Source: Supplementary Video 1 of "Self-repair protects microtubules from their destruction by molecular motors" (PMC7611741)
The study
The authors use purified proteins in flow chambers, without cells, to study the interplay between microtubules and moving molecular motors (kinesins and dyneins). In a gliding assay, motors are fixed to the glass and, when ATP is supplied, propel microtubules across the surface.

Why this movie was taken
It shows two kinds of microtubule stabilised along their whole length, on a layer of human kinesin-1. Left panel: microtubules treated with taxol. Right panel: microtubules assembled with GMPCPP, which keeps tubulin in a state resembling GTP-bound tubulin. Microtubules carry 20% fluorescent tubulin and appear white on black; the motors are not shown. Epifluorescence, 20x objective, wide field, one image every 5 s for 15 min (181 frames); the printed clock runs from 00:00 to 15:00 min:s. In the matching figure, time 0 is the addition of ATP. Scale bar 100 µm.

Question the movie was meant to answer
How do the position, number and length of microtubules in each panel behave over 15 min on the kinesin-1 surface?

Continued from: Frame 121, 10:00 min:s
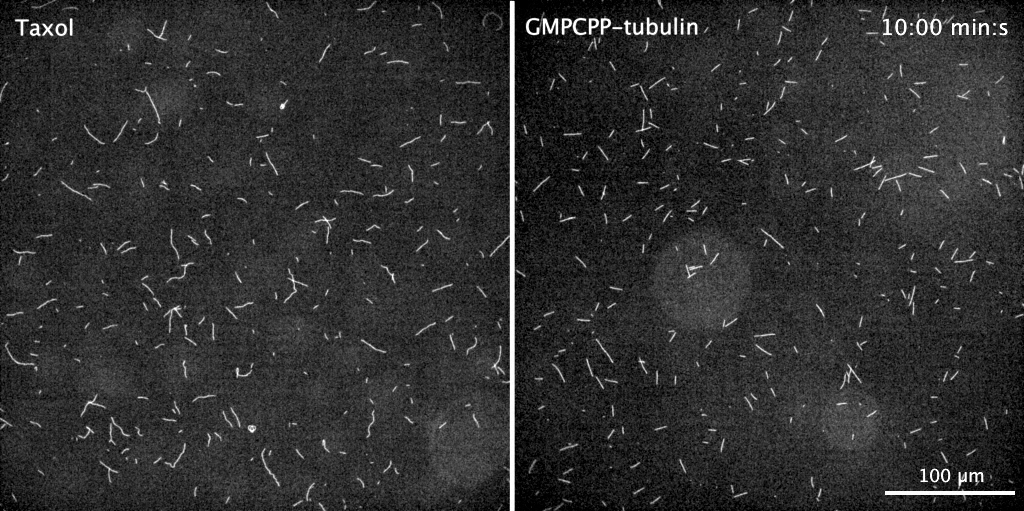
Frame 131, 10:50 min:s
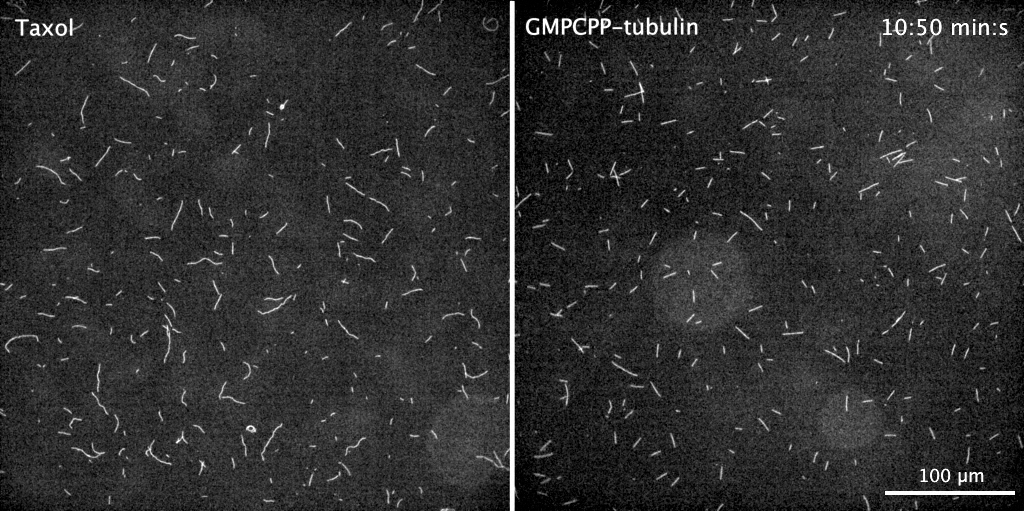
Kinesin-1 drives the circling taxol microtubule into a second lap in the same direction and almost on the same spot. Its arc opens upward at 10:00, then to the right by 10:15, downward by 10:30 and to the left by 10:50, about three-quarters of a turn in 50 s, close to its earlier pace. Such repetition makes chance tip steering less likely and favours a lasting curve or twist in its lattice, although steering is not excluded. Another taxol microtubule, about 30 µm long, makes a broad U-turn without closing a loop, so tight coiling does not always follow bending. The oldest bright knot remains held at its fixed tip. The small ring also stays in place, tightly wound.

Two freely gliding taxol microtubules, about 26 and 23 µm long, advance roughly 22-24 µm without clear shortening. GMPCPP rods cross and separate without coiling, and several of similar heading draw close together by 10:50. Numbers stay broadly similar in both panels, so neither lattice shows clear motor-driven loss.

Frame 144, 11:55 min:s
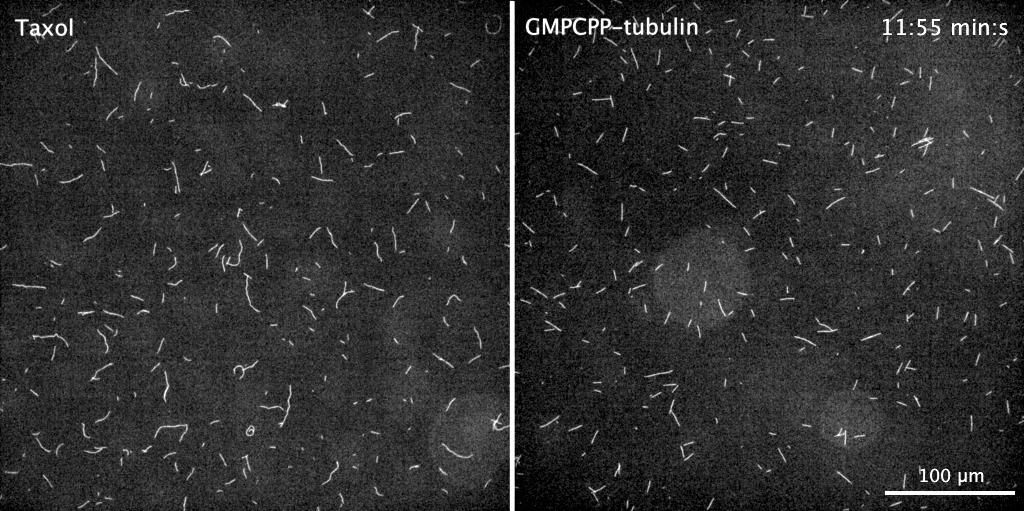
Kinesin-1 turns taxol microtubules without shortening them. One about 30 µm long slides free of a crossing partner, its leading tip swings upward by 11:20, and the rest then threads along the same bend. Its tip covers roughly 23 µm between 11:10 and 11:55 (about 0.5 µm/s) and its length stays the same, so turning costs no visible tubulin.

The circling taxol microtubule completes its second lap near 11:15 and starts a third in the same direction while a neighbour crosses it. A lasting curve or twist in its lattice now looks still more likely than chance steering. The small ring opens at about 11:30, one end springing out and then winding round, so its filament is still being pushed round and is not frozen. The oldest knot stays fixed at its tip; it opens into a small loop by 11:40 and a short neighbour then glides into it, which makes it look longer and brighter.

Several nearly parallel GMPCPP rods that had drawn together travel as a group, shifting by roughly 20-25 µm. Rods can be followed from image to image keeping their places, so they are moving together; one falls behind at about 11:30. Others glide without coiling, and numbers remain broadly similar in both panels.

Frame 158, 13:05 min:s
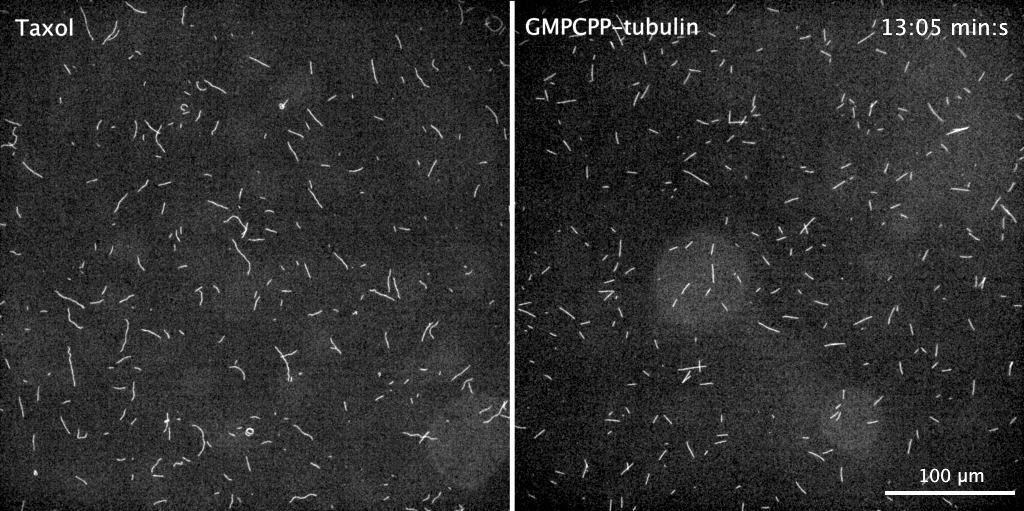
Kinesin-1 carries the compact GMPCPP group along together. The nearly parallel rods narrow into one bright streak that shifts steadily by about 26 µm in 70 s (nearly 0.4 µm/s), so the members probably share polarity. Whether they are bonded or merely aligned remains open. Other GMPCPP rods glide singly without coiling.

The circling taxol microtubule finishes its third lap near 12:20 and continues the same way, its arc opening down-left and somewhat wider by 13:05. This still favours a lasting lattice curve or twist, but one that can probably relax. The small ring, its loose end still shifting round, winds tight again by about 12:35. The oldest knot stays fixed at its tip; the short microtubule that had entered it comes out on the far side by 12:25 and glides on, so neighbours can pass over a snag without being trapped.

A free taxol microtubule about 28 µm long advances roughly 28 µm without clear shortening, and a taxol star at 12:30-12:40 loosens into a hook with crossing neighbours. Numbers remain broadly similar in both panels, with no clear lattice loss.

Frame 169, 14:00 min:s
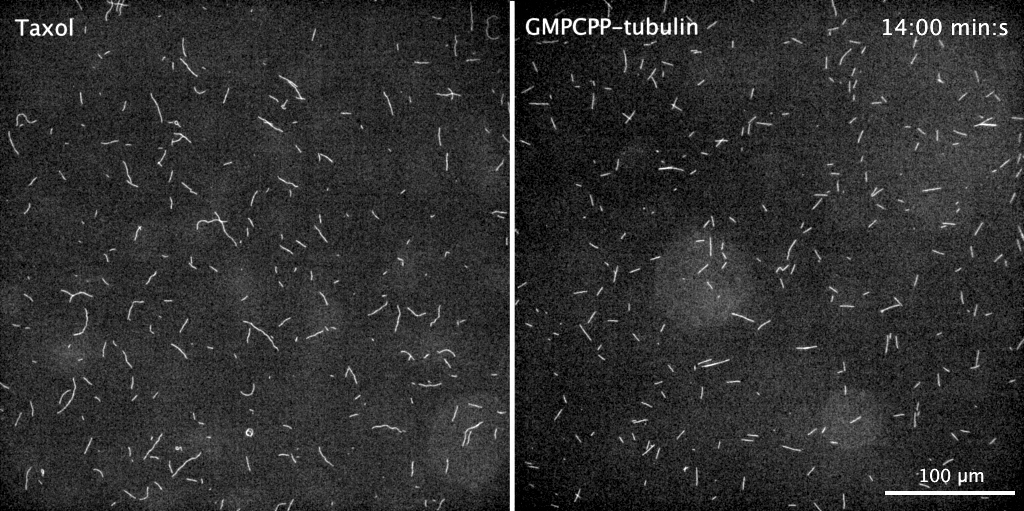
Kinesin-1 now probably breaks one long-trapped taxol microtubule. The oldest knot is compact until about 13:35, with nothing approaching it. A straight segment then slides out of it from 13:40, is still joined at 13:55 and is separate by 14:00, about 10-11 µm long and gliding away. The short arm and a small hook stay behind at the same fixed tip. The segment and the remnant together carry about as much fluorescence as the knot did, and their lengths add up to roughly the 21 µm of the filament first caught at 04:25. That fits a microtubule snapping within its coil under motor force. The cut itself is hidden by overlap, so release of a second, unnoticed filament is not excluded.

The circling taxol microtubule straightens by 13:30 and then curves the other way, reversing its sense of rotation. A permanent curve in its lattice therefore cannot by itself explain the circling. The small ring stays in place.

Elsewhere, two taxol microtubules meet, overlap from about 13:40 and form a crossing, each still advancing. A free one about 15 µm long covers roughly 25 µm in 55 s (about 0.45 µm/s) without clear shortening.

The GMPCPP streak shifts about 21 µm (near 0.4 µm/s), with one rod diverging from it by 14:00. Other rods converge near 13:40, then spread without coiling. Numbers remain broadly similar in both panels.

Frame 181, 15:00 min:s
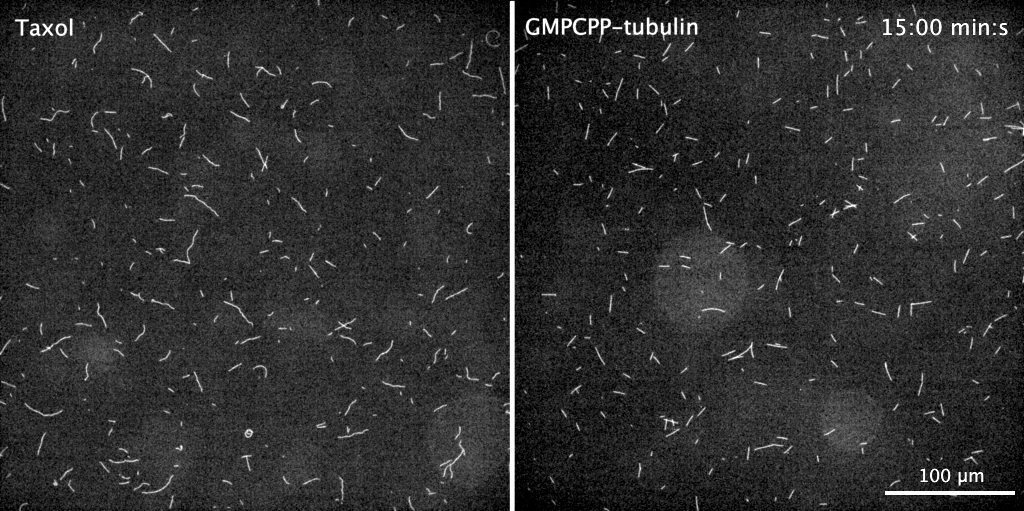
Kinesin-1 is still moving both stabilised populations after 15 min. The crossed taxol pair slides apart by about 14:30: one member, about 30 µm long, advances roughly 27 µm in 60 s (0.45 µm/s) without shortening, while the other bends around and glides away. The remnant of the oldest knot is still held at the same fixed tip, now a smaller bright spot with its short arm, while the segment that left it glides off. The circling microtubule straightens near 14:20, then curves in its original sense again and is once more an arc at 15:00. The small ring stays put; its total fluorescence has dropped no more than that of the taxol panel as a whole, so over a dozen minutes of tight turning it has lost no visible tubulin.

The GMPCPP streak advances about 20 µm and frays at one end. Rods still cross without coiling, though one is gently bowed, so their stiffness limits bending without abolishing it.

Over the whole movie, the microtubules have changed position continually, while typical lengths and numbers remain similar to time zero in both panels. Freely gliding taxol microtubules hold about 0.46-0.48 µm/s, but GMPCPP microtubules slow from about 0.48 to 0.39 µm/s, for a reason not visible here. Motor stepping does not visibly destroy most lattices stabilised along their length, presumably because taxol or GMPCPP secures the dimers. Small defects or loss of single dimers would escape detection here, and exchange across the field edges limits what numbers alone can show.

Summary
Anchored kinesin-1 uses ATP to push microtubules lengthwise; from known motor polarity, the minus end presumably leads. Both populations were already displaced within 10 s. Taxol microtubules kept a typical 0.46-0.48 µm/s throughout, while GMPCPP microtubules slowed from about 0.48 to 0.39 µm/s, for a reason the movie does not show. Neighbours took independent headings, and most crossings separated, which argues against flow or permanent bundling.

Lattice stiffness shaped the paths. GMPCPP microtubules glided mostly as straight rods and never visibly coiled. Taxol microtubules coiled in two different ways. Three were caught at the leading tip, which stayed fixed while motors bunched the shaft behind it into a bright knot: one for nearly four minutes (01:20-05:10) and one for about 70 s (07:55-09:05), both then gliding off, and one from 04:25 to the end. Others looped without being caught: one 26 µm filament glided through three successive loops at normal speed and from about 06:05 stayed wound in or near a small ring, with its ends still shifting. What held the tips, perhaps faulty motors, is not visible.

Freely gliding filaments followed singly did not measurably shorten. The one probable breakage was in the longest-held taxol coil, which shed a segment at 13:40-14:00.

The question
Positions changed continually in both panels. Numbers did not fall: about 190-210 taxol and 220-245 GMPCPP objects were detected at every time sampled. Typical isolated lengths stayed near 7-8 µm in both. Long taxol filaments above 20 µm went from about 17 to 13 per frame, a difference small enough for sampling and exchange across the edges, though a few breaks could contribute. The movie therefore answers clearly that lattices stabilised along their whole length survive 15 min of gliding without gross destruction. Losses of a few dimers, small end losses or rare breaks could be missed. This movie has no unprotected lattice, but in the study's companion movie of capped microtubules with an unstabilised GDP shaft on kinesin-1, detected objects fell from about 180 to 15 in the same time. Separate work also reports GDP microtubules breaking and depolymerising as they glide on kinesin-1 (PMC13345139). Together these support stabilisation as the reason for survival.

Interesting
1. A taxol microtubule held at its tip for nine minutes probably snapped. The segment and the remnant together match the knot's fluorescence and the original length of about 21 µm. A second filament hidden in the knot is not excluded. Taxol may thus protect against loss of dimers but not against every sharp, sustained bend. Test: add known fractions of inactive kinesin, use two tubulin colours, and image held coils at higher magnification.

2. One taxol microtubule circled in the same direction for more than three laps of about 70 s (08:50-12:20 and beyond), straightened, turned the opposite way (about 13:35-14:20), then resumed. A permanent lattice curve alone does not explain a reversal; a twisted lattice that rotates as it glides, or tip steering, might. Test: defined protofilament numbers, different motor densities, and a marker reporting rotation.

3. GMPCPP rods drew together by about 11:00 and travelled as a group at nearly 0.4 µm/s until 15:00, some members leaving. They probably share polarity; bonding is uncertain. Test: mark polarity, use two tubulin colours, and vary crowding and ionic strength.

